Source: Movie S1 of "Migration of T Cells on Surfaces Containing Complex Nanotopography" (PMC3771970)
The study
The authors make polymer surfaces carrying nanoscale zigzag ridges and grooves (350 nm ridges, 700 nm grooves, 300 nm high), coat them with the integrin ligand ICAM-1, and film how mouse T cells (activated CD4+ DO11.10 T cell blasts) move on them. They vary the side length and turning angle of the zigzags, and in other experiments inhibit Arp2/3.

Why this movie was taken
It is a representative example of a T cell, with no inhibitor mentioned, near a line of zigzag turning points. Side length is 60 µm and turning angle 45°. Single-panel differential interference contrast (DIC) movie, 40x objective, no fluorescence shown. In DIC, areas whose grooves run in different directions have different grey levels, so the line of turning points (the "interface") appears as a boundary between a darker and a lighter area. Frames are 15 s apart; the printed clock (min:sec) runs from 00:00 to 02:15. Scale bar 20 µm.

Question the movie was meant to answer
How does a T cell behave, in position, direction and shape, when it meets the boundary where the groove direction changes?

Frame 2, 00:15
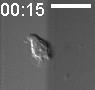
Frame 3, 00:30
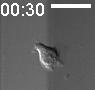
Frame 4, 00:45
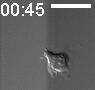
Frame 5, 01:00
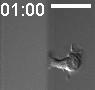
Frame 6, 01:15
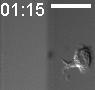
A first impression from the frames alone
The T cell turns about 30 s after its front enters the new grooves, as its rear clears the line. Seen: the front is clearly past the line at 00:30, but the body stays oblique through 00:45. The axis swings to nearly perpendicular at 01:00, when the rear also sits just beyond the line. Inference: the front does not steer alone. Persistent polarity, or a rear still bound to old ridges, could delay the turn until the uropod changes ridge domain. The alternative is that the front simply needs this long to rebuild its actin network. The timing match comes from one cell sampled every 15 s.

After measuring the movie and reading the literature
T cell curves while crossing a groove-direction boundary
In one T cell crossing a line where nanogrooves change direction, the sharpest part of the turn falls in the same 15-second interval in which the rear leaves the line, but with one crossing filmed this coarsely nothing shows that the rear controls the turn.

The claim that matters, that the rear delays the turn, could not be tested. It needs many crossings filmed every 1-2 s, cells of different length, and a myosin or uropod perturbation. There is one complete crossing suited to timing, filmed every 15 s.

What is seen, in 1 of 1 cell: a T cell meets the line where the nanogrooves change direction, crosses without stopping and leaves on a new course. Centroid heading per step is about -56, -42, -35, +3, +10 degrees, and the long axis goes from about -36 to +25 degrees between 00:45 and 01:00. The rear edge clears the line in that same interval. So the coincidence is real. However, the front meets the line at 00:00-00:15, some 20 degrees of heading change comes earlier, and the cell at 00:45 is nearly round (aspect ratio about 1.2), so 'oblique until then' is a weak reading.

Which end changes first? New area points ahead of vacated area by 4-14 degrees at 00:30-00:45, before the rear clears, and by 24-26 degrees in the next step. In the first two steps there is no lead (-3 to +4), which goes against a front-led turn from first contact. In the other untreated movie the front is ahead at the start of 6 of 6 turns of at least 15 degrees, from 4 tracks. This is how these cells turn in general and is partly built into the geometry; it does not exclude a rear delay.

In the CK-636 movie, one cell swings its axis from -55 to +25 degrees with its rear still on the old side. It is drug-treated and defocused at 06:00-06:15, but the axis is still +9 to +21 degrees once sharpness recovers. Rear clearance was not needed there.

Heading changes of at least 35 degrees occur in 3 of 12 clean step pairs in S2, one in a cell wholly on one side, so the S1 step is not unusual.

Because the cell takes about 45 s to pass the line, a response lag of that size and rear clearance coincide. I put a turn with front ahead and coincident rear clearance at 55%, a spontaneous turn at 25%, rear control at about 12%; all mechanisms are inferred.

All six figures were viewed. Fig 3B prints this cell as 'crossing'; the text credits front lamellipodia, and does not time the rear. Rear-based direction memory (PMC7877599), uropod anchorage (PMC2276041) and turning on ridges (PMC9092214) are known. What is left is a timing description in one cell.

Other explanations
1) Spontaneous turn unrelated to the grooves, about 25%. For: in S2, 3 of 12 clean step pairs change heading by at least 35 deg (44, 50, 62), 1 of these 3 in a cell with no part on the other side. The S1 heading (+12 at most before cropping) never reached the expected groove angle of about 67.5 deg (inferred from Fig 2A geometry; groove lines and V-or-inverted-V sense not resolved in S1). Against: the new direction is the one a V-shaped pattern would favour, if it is a V.
2) Rear/uropod anchoring or rear polarity delays the turn until it changes domain (first reader), about 12%. For: 1 of 1 crossing has the sharpest step with rear clearance; no front lead in the first two steps. Against: some turning and front lead (00:30-00:45) precede rear clearance; S3 axis swing with rear on the old side (drug-treated). Not excluded.
3) Steering by the small debris below the cell, about 5%. For: it lies at about (68,76), near the cell edge at 00:45-01:00. Against: the cell passes beside it.
4) Segmentation or frame artefact, under 3%: stable over eight settings.

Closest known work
Nearest: PMC3771970 (source, opened): same cell, crossing reported, lamellipodia-based explanation, no front/rear timing.
PMC7877599 (opened at passages): Dictyostelium directional memory, about 20 s at the pseudopod and about 2 min through rear myosin. Same: rear-based memory of direction is already proposed. Differs: no topography.
PMC9092214 (opened at passages): HL60 cells on nanoridges turn after an electric-field switch, through front actin waves, over minutes. Differs: straight ridges, whole cell gets the new cue at once.
PMC2276041 (opened at passages): T-cell uropod transiently anchors to collagen fibres and detaches, apparently passively. Differs: 3D, no boundary.
PMC7642591 (review) and PMC10557721 (T cells on ICAM-1 lanes/grids), opened at passages: no front-versus-rear timing in the passages read. The authors' earlier straight-groove paper (ref 13) was not opened.
What is left as new: only the timing description in 1 cell.

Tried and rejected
FFT for groove lines in S1: no peak at the expected 2.3 px period. Axis by side in S2 to infer groove direction: 3 and 14 cell-frames, ambiguous. A stricter S2 tracker merged cells and was discarded, replaced by gated step pairs. My earlier statement that the turn is front-led from first contact was dropped: the gain-minus-loss measure shows no lead in the first two steps. Using front lead as evidence specific to interfaces was dropped: S2 turns show it as well.

